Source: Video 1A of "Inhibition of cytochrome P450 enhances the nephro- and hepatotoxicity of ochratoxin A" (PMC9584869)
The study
The authors give mice the food mould toxin ochratoxin A (OTA), with or without ABT (150 mg/kg by gavage, 2 h earlier), and examine liver and kidney.

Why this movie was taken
To follow OTA in the liver of a living C57BL6N mouse by two-photon imaging, for comparison between vehicle and ABT. OTA (7.5 mg/kg) is injected through a tail vein catheter within seconds of the start. Blue is auto-fluorescence associated with OTA, which may come from OTA or its metabolites. Red is TMRE, a mitochondrial dye showing hepatocyte shape. Green is CLF, a fluorescent bile acid analogue injected about 5 min before the end to show where the bile canaliculi are. The compartments considered are blood sinusoids, hepatocytes and bile canaliculi. The printed clock gives minutes after OTA injection, 0.0 to 123.1 min. Scale bar 50 µm.

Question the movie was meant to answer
Where in the liver tissue is the OTA-associated signal found after injection, and how does it change over time?

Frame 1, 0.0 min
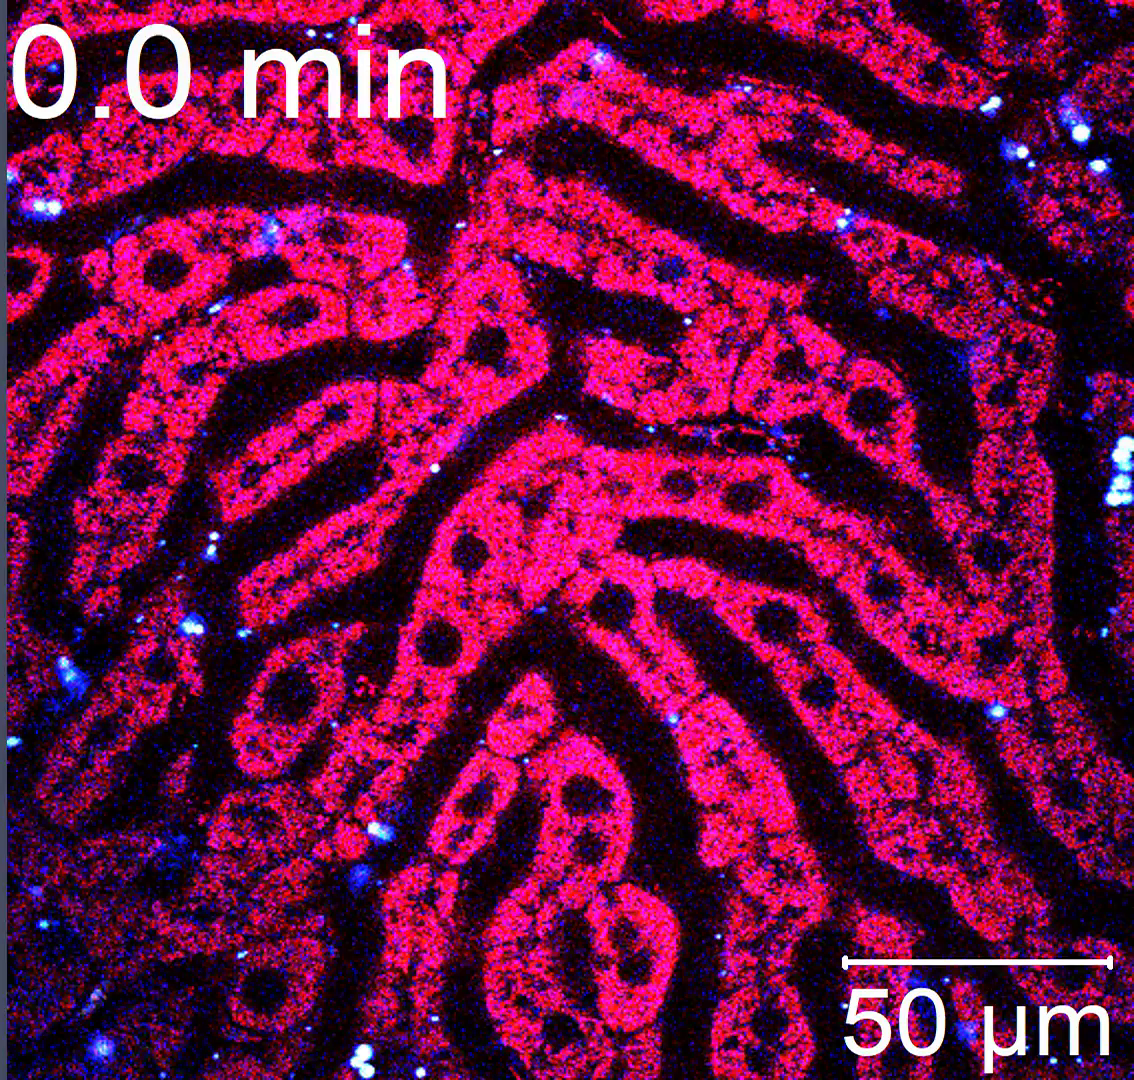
This is the liver of a living mouse, where hepatocytes stand in branching plates between blood sinusoids. Each hepatocyte takes up solutes from blood across its sinusoidal face, metabolises them, and can export them across its apical membrane into bile canaliculi, the fine channels sealed between neighbouring hepatocytes. OTA is known from other work to travel in blood largely bound to albumin and to enter cells through organic anion transporters. The experiment asks how it distributes among blood, cell and bile, and, by comparison with ABT, whether cytochrome P450 activity alters that.

The tissue is now at baseline. Hepatocytes hold TMRE in their dense mitochondria, so their membrane potential is evidently maintained, while their round nuclei exclude the dye; some cells appear binucleate, as is normal. The sinusoids remain dark, so OTA has not detectably reached them. The weak OTA-channel signal already in hepatocyte cytoplasm is probably native NAD(P)H fluorescence, a background against which uptake must be judged. Intense spots along the sinusoid walls also precede OTA; they are probably vitamin A droplets in stellate cells, or lysosomal pigment in Kupffer cells. Thin dark lines mark some hepatocyte borders, but canaliculi cannot be identified securely until CLF arrives.

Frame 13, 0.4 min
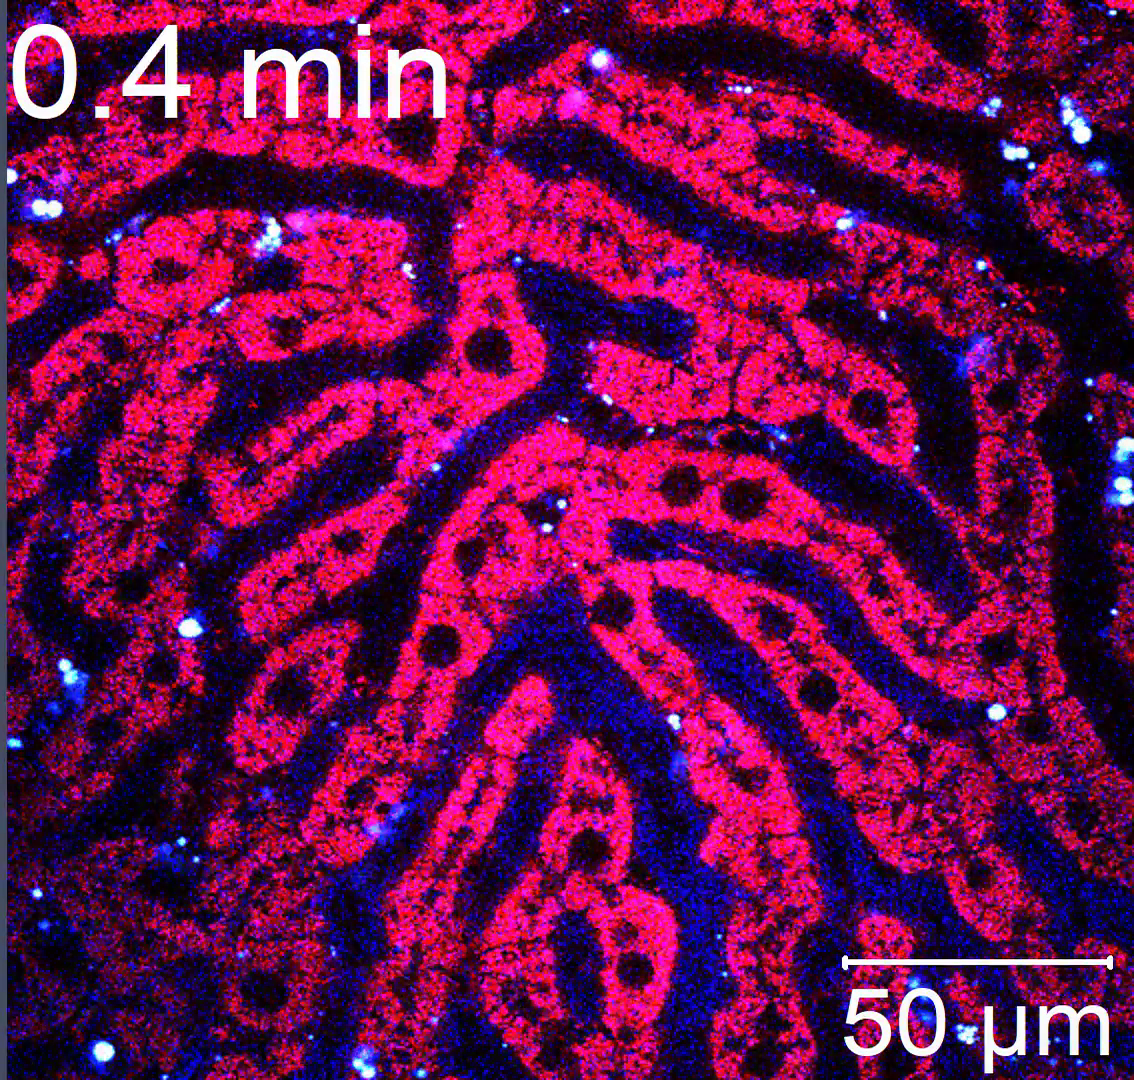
OTA has now reached the liver in the blood: the sinusoids, still dark at about 0.3 min, carry OTA-associated signal at 0.4 min. A bolus sweeping in with the circulation explains so abrupt a rise. This early, the signal is probably mostly parent OTA in plasma, much of it albumin-bound, since liver metabolism has had little time to act.

The sinusoids do not fill equally. The converging channels in the lower part of the field carry most signal, while some at the right and upper margins remain nearly dark. Blood probably reaches these branches by paths of different length or speed, though flow direction cannot be read here.

Hepatocytes show no clear gain: their cytoplasm stays dominated by TMRE and their nuclei remain dark, so bulk uptake lags behind delivery. A slight focal shift, which also changes which nuclei are visible, could hide a small rise. The wall-associated spots look brighter, but they predate OTA and are not evidence of its capture.

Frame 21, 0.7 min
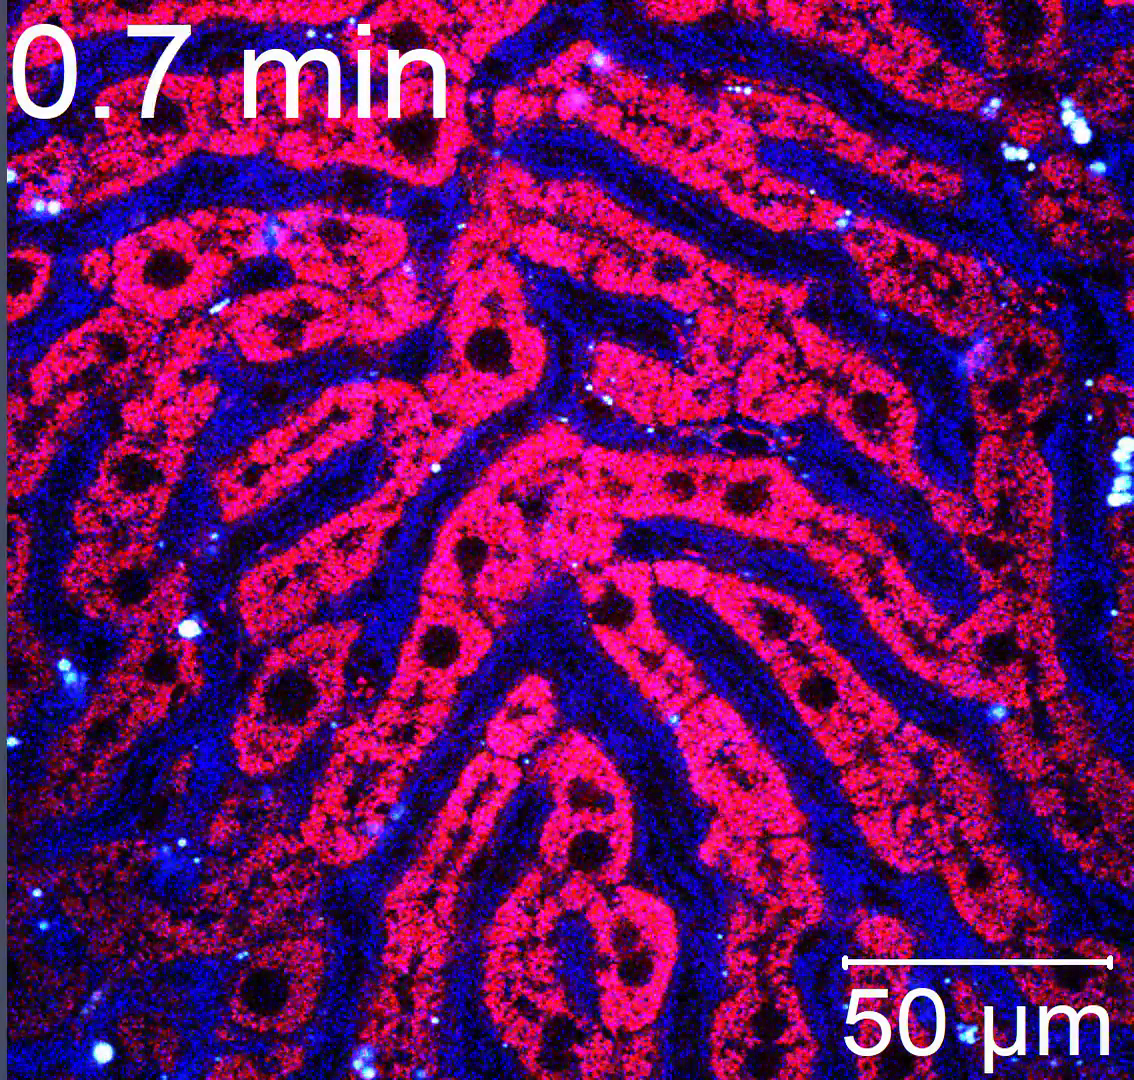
The blood has now carried OTA through the whole visible sinusoidal network. Branches at the right and upper margins that were nearly dark at 0.4 min filled within about 8 seconds. The sinusoid along the right edge was among the last, trailing the earliest channels in the lower centre by about 4 to 5 seconds, and the differences between branches have largely evened out. These branches were therefore perfused but reached later, which supports unequal transit paths over blocked flow.

Within many sinusoids, OTA-associated signal is stronger along the walls, with darker streaks along the middle. Red cells probably cause this: they travel in the core, exclude albumin-bound OTA and absorb light, leaving labelled plasma at the edge. OTA may also be passing through the endothelial fenestrae into the space of Disse, against the hepatocyte surface, but that gap is too thin to separate from plasma here.

Hepatocytes gain only about 6% in the OTA channel, in step with the blood and with no gradient inward from the sinusoid. Out-of-focus plasma could explain this as well as rapid entry, so delivery still outpaces any demonstrable uptake.

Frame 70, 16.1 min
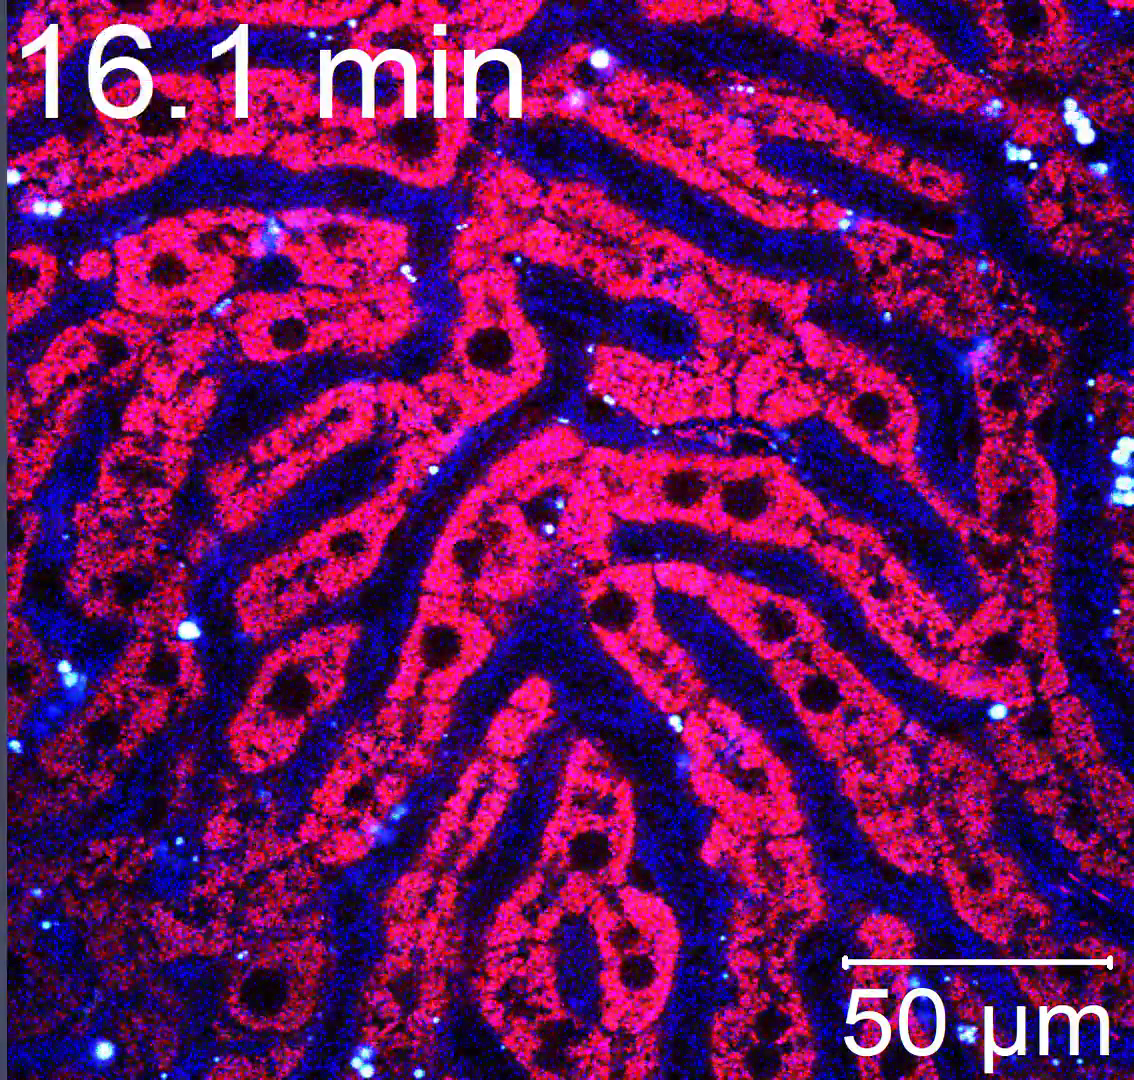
The blood has given up a little OTA-associated signal and then settled to a plateau. All the sinusoids remain labelled at 16.1 min. The network dims by roughly a tenth within the first minute or so after filling, then holds steady apart from local fluctuation. Mixing of the bolus through the circulation and early distribution to tissues probably explain the drop; other wild-type mice given OTA show the same early decrease and plateau (PMC9525345). That so much stays in blood fits tight albumin binding, which leaves little free toxin for uptake at any moment.

Hepatocytes show no convincing OTA-channel gain beyond the small early step, and no OTA-rich network has appeared along their shared borders, so there is no visible evidence of biliary export yet. Their cytoplasm has, however, brightened by about a third in the CLF channel although no CLF has been seen to arrive, with nuclei and blood largely spared. Native flavin fluorescence, a product of TMRE or an OTA metabolite could contribute. TMRE retention shows that their mitochondria remain polarised.

Brief TMRE-positive streaks aligned with the sinusoids, as at 13.4 min, are probably passing leukocytes or platelets, whose mitochondria hold the dye; blood is therefore still flowing.

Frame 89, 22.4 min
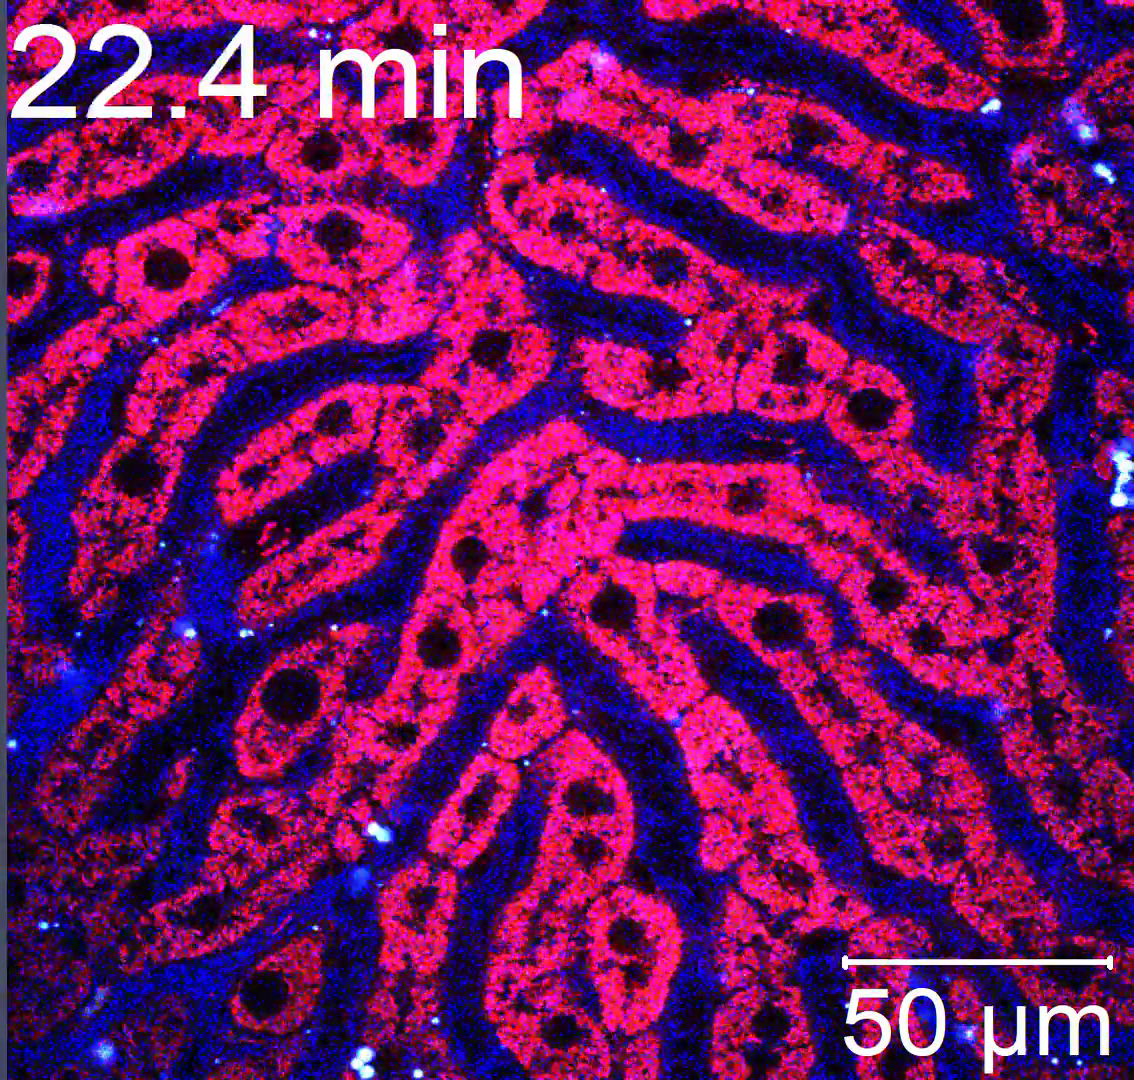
Blood still holds most of the visible OTA-associated signal at 22.4 min, with no clear further fall since 16.1 min, as expected if albumin-bound toxin clears slowly. What varies is how individual sinusoids carry it. The curved sinusoid in the middle of the field has a dark core at 16 to 18 min, is labelled almost across its width at 19.1 min, and is streaked again at 20.4 min. Shifting red-cell content probably explains this: more packed red cells leave less labelled plasma.

Hepatocytes show no secure OTA uptake. Their nuclei remain dark, their mitochondria still hold TMRE, and the thin borders between neighbours stay dark, so bile shows no detectable OTA. The tissue has moved to a slightly different depth by 22.4 min, so newly visible nuclei, altered sinusoid outlines and lost wall-associated spots are not cellular changes.

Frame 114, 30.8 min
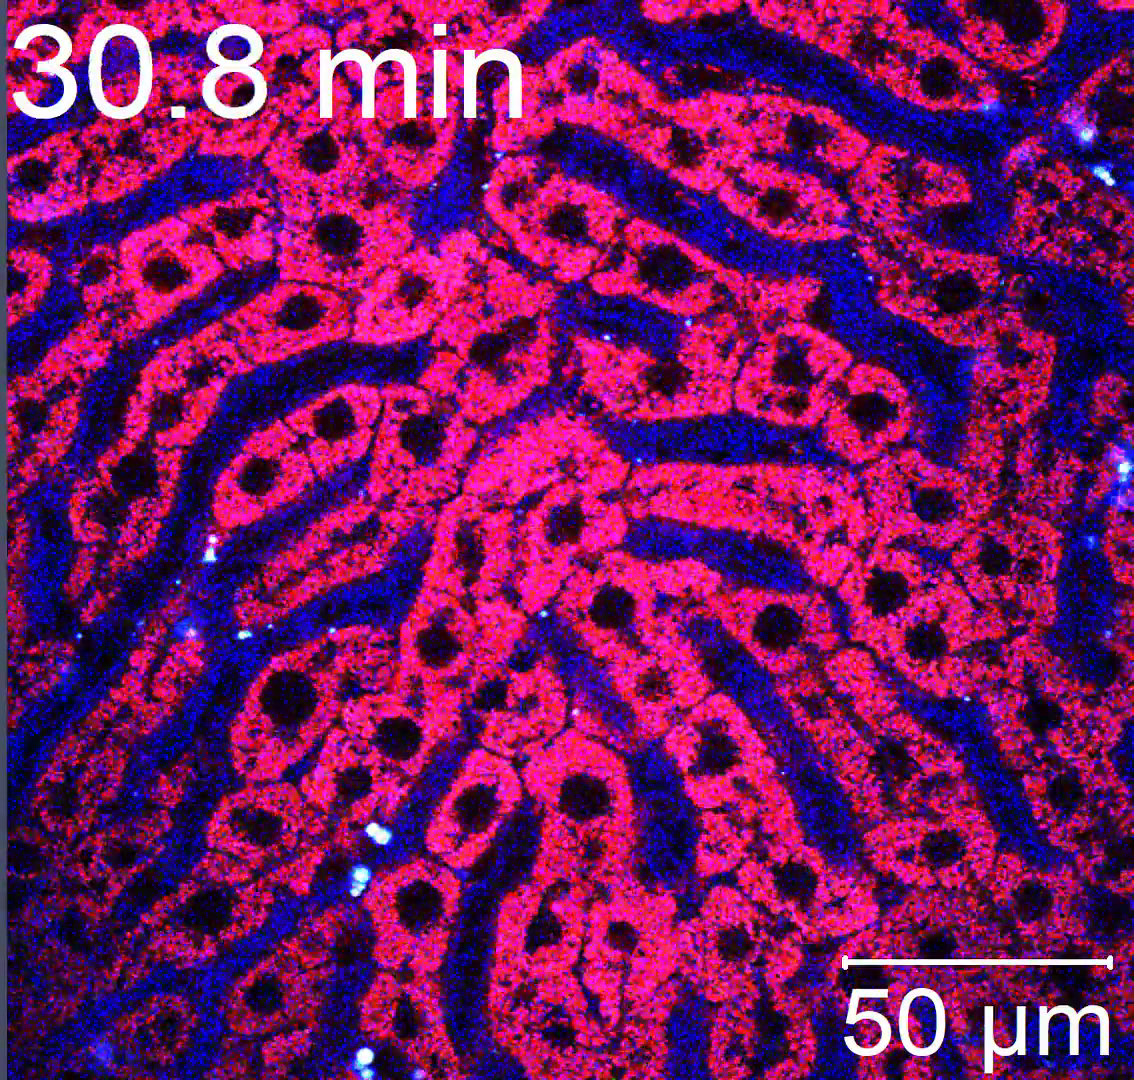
Blood remains the main visible compartment for OTA at 30.8 min, with the sinusoids still labelled and no consistent decline since 22.4 min. The broad sinusoid in the upper part of the field fills almost across its width at about 25 to 26 min, then regains a dark core by 28 min. Such reversible changes support shifting red-cell content, and therefore continuing flow, rather than toxin being lost and replaced.

By 30.8 min the optical plane has moved within the tissue, so hepatocytes now interrupt the central sinusoid and more nuclei appear; neither is remodelling. The new plane gives a better view of hepatocyte contacts, where many thin, dark borders run between neighbours. Some probably contain canaliculi, yet none shows OTA enrichment, strengthening the case that biliary export is still undetectable. Cytoplasmic OTA shows no secure gain beyond this depth change. The hepatocytes still retain TMRE, with no sign that their mitochondria are depolarising.

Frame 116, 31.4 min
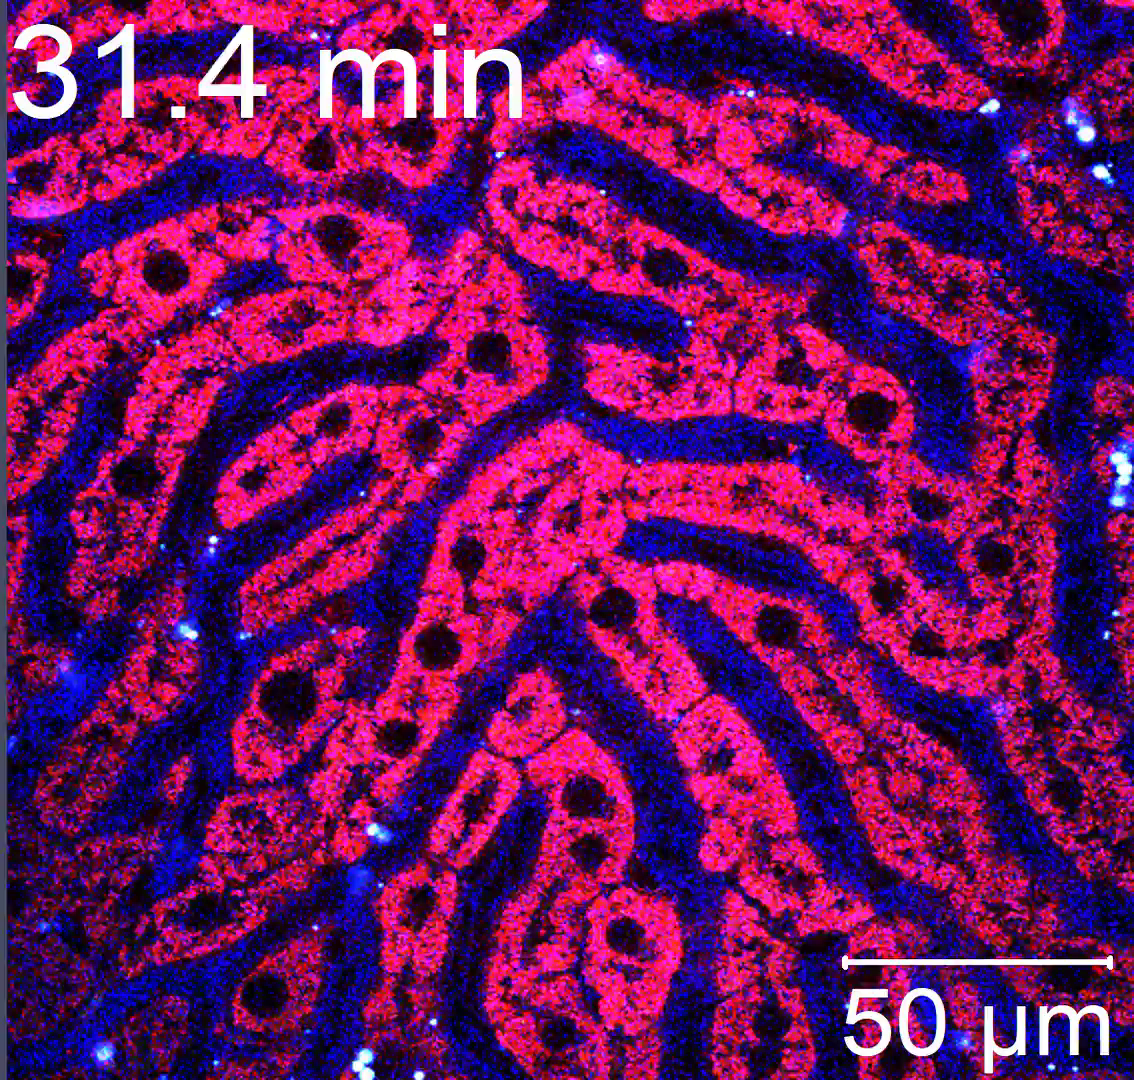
The liver shows no new OTA handling over these 0.6 min. Between 31.1 and 31.4 min the optical plane jumps back toward the earlier depth, changing the whole field at once. The central sinusoid, interrupted by hepatocytes at 30.8 min, is again a continuous channel joining its neighbours, and many nuclei drop out of view. Blood vessels cannot be rebuilt that fast, which confirms that the interruption was a matter of depth: the sinusoids run in three dimensions through the hepatocyte plates.

At both depths OTA stays mainly in the blood, with dark, probably red-cell-rich cores in many sinusoids, so this distribution is not peculiar to one plane. Small differences in sinusoidal brightness across the jump cannot be read as clearance. Some plates have a thin, TMRE-poor line midway between two sinusoids, where a canaliculus would be expected, but no clear OTA enrichment marks it. Hepatocytes keep their TMRE and show no secure OTA gain.

